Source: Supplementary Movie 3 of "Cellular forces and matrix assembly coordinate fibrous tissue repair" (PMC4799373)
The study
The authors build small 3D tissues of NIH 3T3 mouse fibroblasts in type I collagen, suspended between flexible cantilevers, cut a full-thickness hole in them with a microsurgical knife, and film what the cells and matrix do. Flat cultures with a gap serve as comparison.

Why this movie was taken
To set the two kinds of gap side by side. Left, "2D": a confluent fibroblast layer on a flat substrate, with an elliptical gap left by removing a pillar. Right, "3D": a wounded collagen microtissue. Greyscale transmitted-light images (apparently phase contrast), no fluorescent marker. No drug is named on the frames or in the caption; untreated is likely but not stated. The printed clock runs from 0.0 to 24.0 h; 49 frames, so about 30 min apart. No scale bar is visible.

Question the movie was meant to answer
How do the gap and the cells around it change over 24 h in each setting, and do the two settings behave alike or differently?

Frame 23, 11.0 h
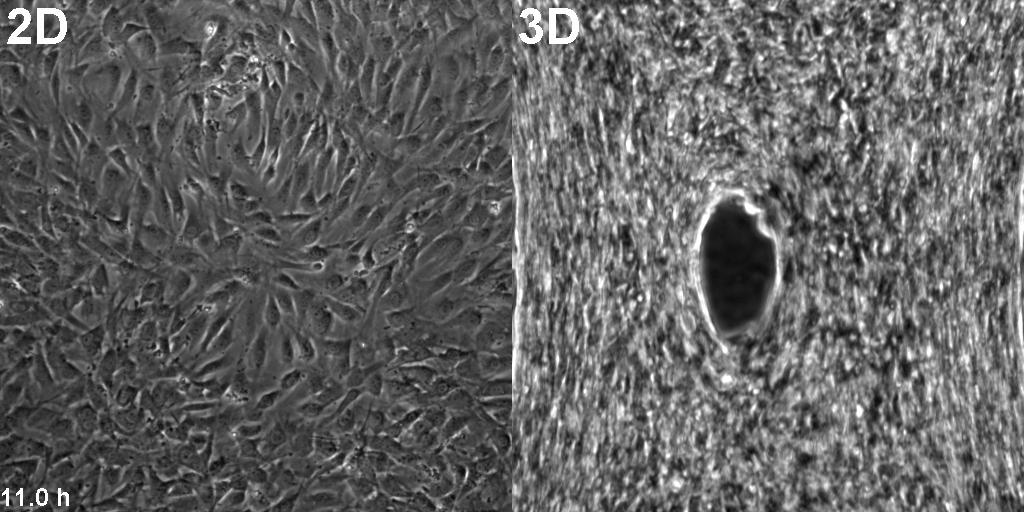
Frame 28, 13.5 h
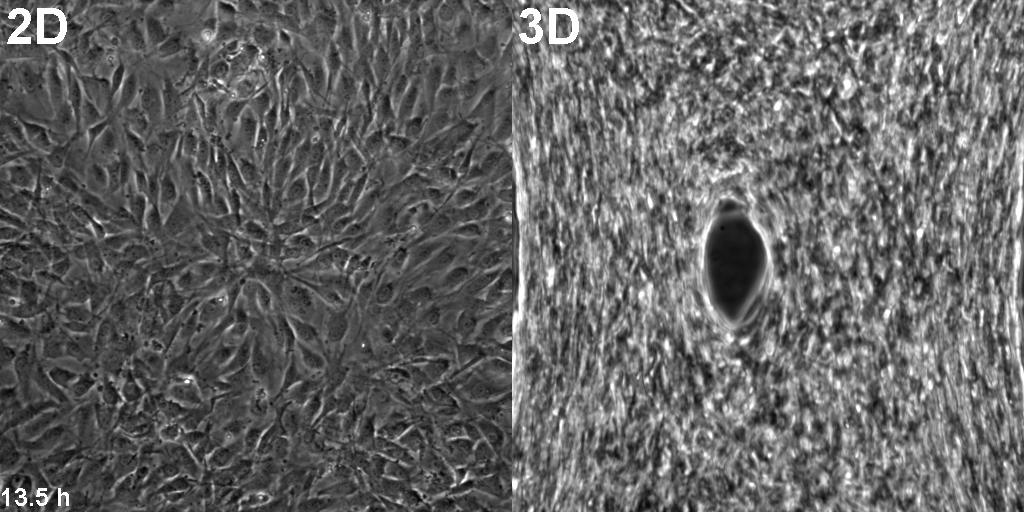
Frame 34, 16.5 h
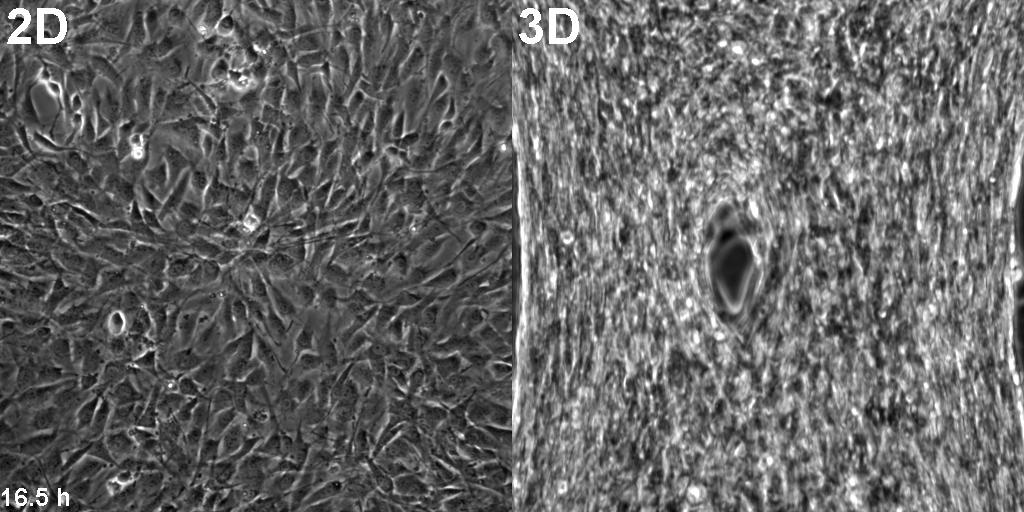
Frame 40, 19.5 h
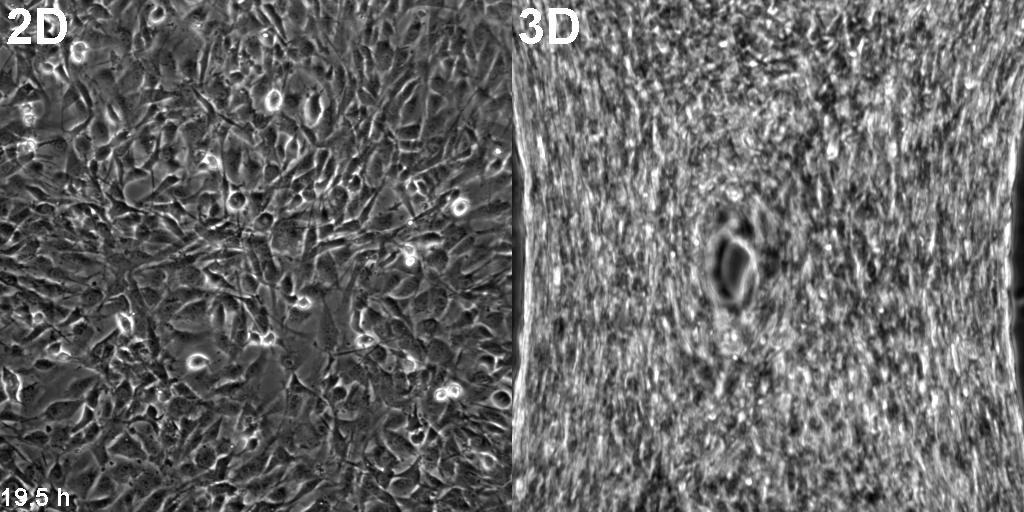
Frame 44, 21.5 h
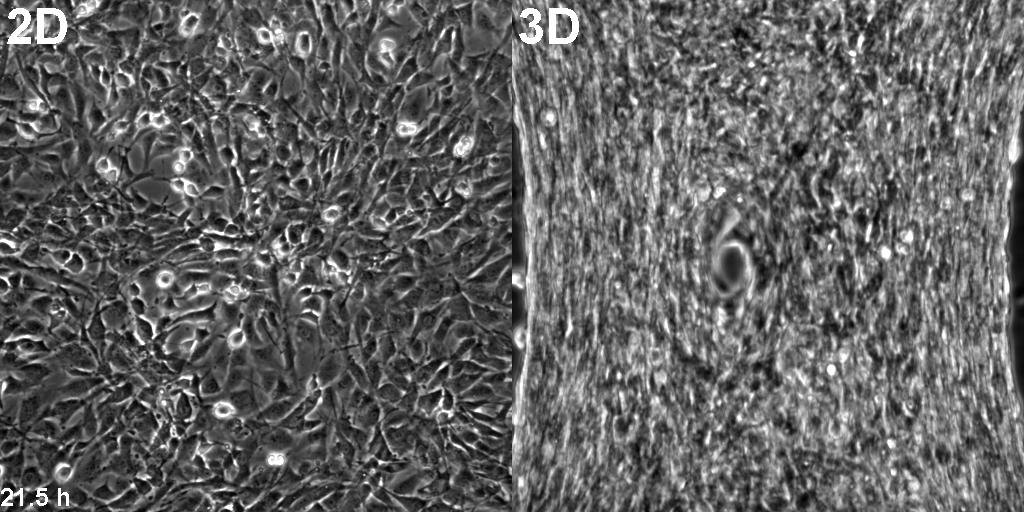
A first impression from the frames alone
The hole closes in discrete nested spans that enclose fluid-like pockets, which fill afterwards. Seen: a fringe lines the lower right curve at about 11 h, and a sheet crosses the upper end by 13 h. A second band crosses further down from about 15.5 h, an inner contour lines the left flank from about 17 h, and another crosses the upper end by 19 h. Each leaves a dark pocket outside the new edge, which later turns grey and mottled while the old outline stays visible. Known: fibroblasts can stretch as tensioned chords across concave edges and assemble fibronectin. Inference: the edge jumps to a new chord and the enclosed space is populated later, so closure is a cycle of spanning and filling. Each jump flattens the tightest curve and may set where the next span can form. A smoothly tightening cable would not leave pockets. Sheets at different depths in a thick edge are the main alternative.

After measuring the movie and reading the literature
Nested rims in a closing tissue wound
As a hole in one small fibroblast tissue closes, faint nested outlines appear inside it; the best-tracked one mostly moves steadily with its dark band behind it, so repeated jumps that trap fluid are not shown, though one or two abrupt steps may occur.

What would decide this, a labelled z-stack of the same tissue, does not exist in the movie. Nothing below shows what the dark bands are made of.

The first reader saw nested outlines in the shrinking hole and inferred that the edge jumps to a new chord, traps fluid, and fills the pocket later. The outlines are real, at about the stated times, and tissue sharpness does not change.

The jump-and-trap cycle is not supported as the general mode. A dark band follows a fringe in 13 of 24 directions, but in only three, all crossing the upper contour, did the fringe move far enough to test. In all three the band moved with it: 20.5, 23.5 and 31.5 pixels against 19.5, 24.5 and 32.5. A pocket left behind would have stayed. The search window favours this result, though unrestricted profiles agree in two directions. The band is at times darker than open medium (5 against 27 at frame 34), and intact tissue contains similar dark patches, so darkness is not evidence of fluid.

Several measurements go the other way. Between 15.0 and 15.5 h the upper edge steps 10 pixels and clear area falls 32%. The left contour appears suddenly, and its band then hardly moves, so an enclosed space there is not excluded. An old outer outline persists at the upper left. The early edge of the same tissue has no band darker than the medium, 0 of 228 measurements against 46 of 453 later, so a halo common to all edges is not the whole answer.

Three other transmitted-light tissues show weak secondary contours and no clear pockets. The only one testable for jumps has no coherent jump. In the fluorescent movies, fibronectin strands enter the gap with poor windows behind and nuclei arriving later, and nuclei fill a collagen-free end of the hole.

The source paper reports this order: fibronectin first, then cells, one layer, then thickening, with tapering sections and arching strands. Figure 2 gives only the end points of a 2D and a 3D gap; Supplementary Fig. 4 shows no myosin cable. Chords becoming successive borders are published for fibroblasts in rigid pores.

My best account, at about 55%, is a thin rim that advances mostly steadily and thickens behind, with perhaps one or two bridging steps in this one tissue. Only those steps would be new, and they are unproven.

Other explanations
1) Repeated spanning and filling with enclosed fluid (first reader), about 15% as the general mode. For: one coherent jump, the abrupt left contour and its stationary band, persisting outer outline at 255 deg. Against: 3 of 3 informative rays co-travel, all of one contour; darkness does not identify fluid. That the frame-32 event alone was a cell or strand bridging the upper end: about 50%, untested.
2) Optical only: one sloping rim or several depths, no spanning, about 25%. For: fixed fringe-band spacing, band darker than medium. Against: early edge of the same tissue lacks a band darker than medium (0 of 228), straight chord-like edges, abrupt step. Focal depth cannot be tested without z.
3) Focus drift or splice, under 5%: sharpness flat.
4) Purse string: not needed. Supplementary Fig. 4b, viewed, shows sporadic phospho-myosin and actin running along the curved edge.

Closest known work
Nearest: PMC4799373 (opened, the source): same system, thin fibronectin template first, cells and thickness after. Left over: whether single abrupt bridging steps occur.
PMC3764044 (opened, passages): fibroblasts in rigid scaffold pores modelled step by step as tensioned chords, each becoming the new border, with fibronectin imaged; area behind the chord assumed filled; no live pockets.
PMC3350529 (opened, passages): original chord model, MC3T3-E1 in rigid pores.
PMC10017124 (opened, passages): same wound model later; matrix rich in fibronectin and collagen III.
PMC4309897 (not opened, abstract in search): epithelial closure over non-adherent gaps by actomyosin cables.

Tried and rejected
Dark intensity as a marker of fluid: rejected. Area curve alone: late threshold merges or splits the lumen. s5 step statistics: segmentation leaked. Focus jump: none. Early-edge control for the halo account: came out against a halo present at every edge, so the purely optical account was not adopted. Co-travel statistics in s8 and s9: separations hit the 12 px search limit, so not used as support. Frames after 41: tissue mottling has the same contrast.

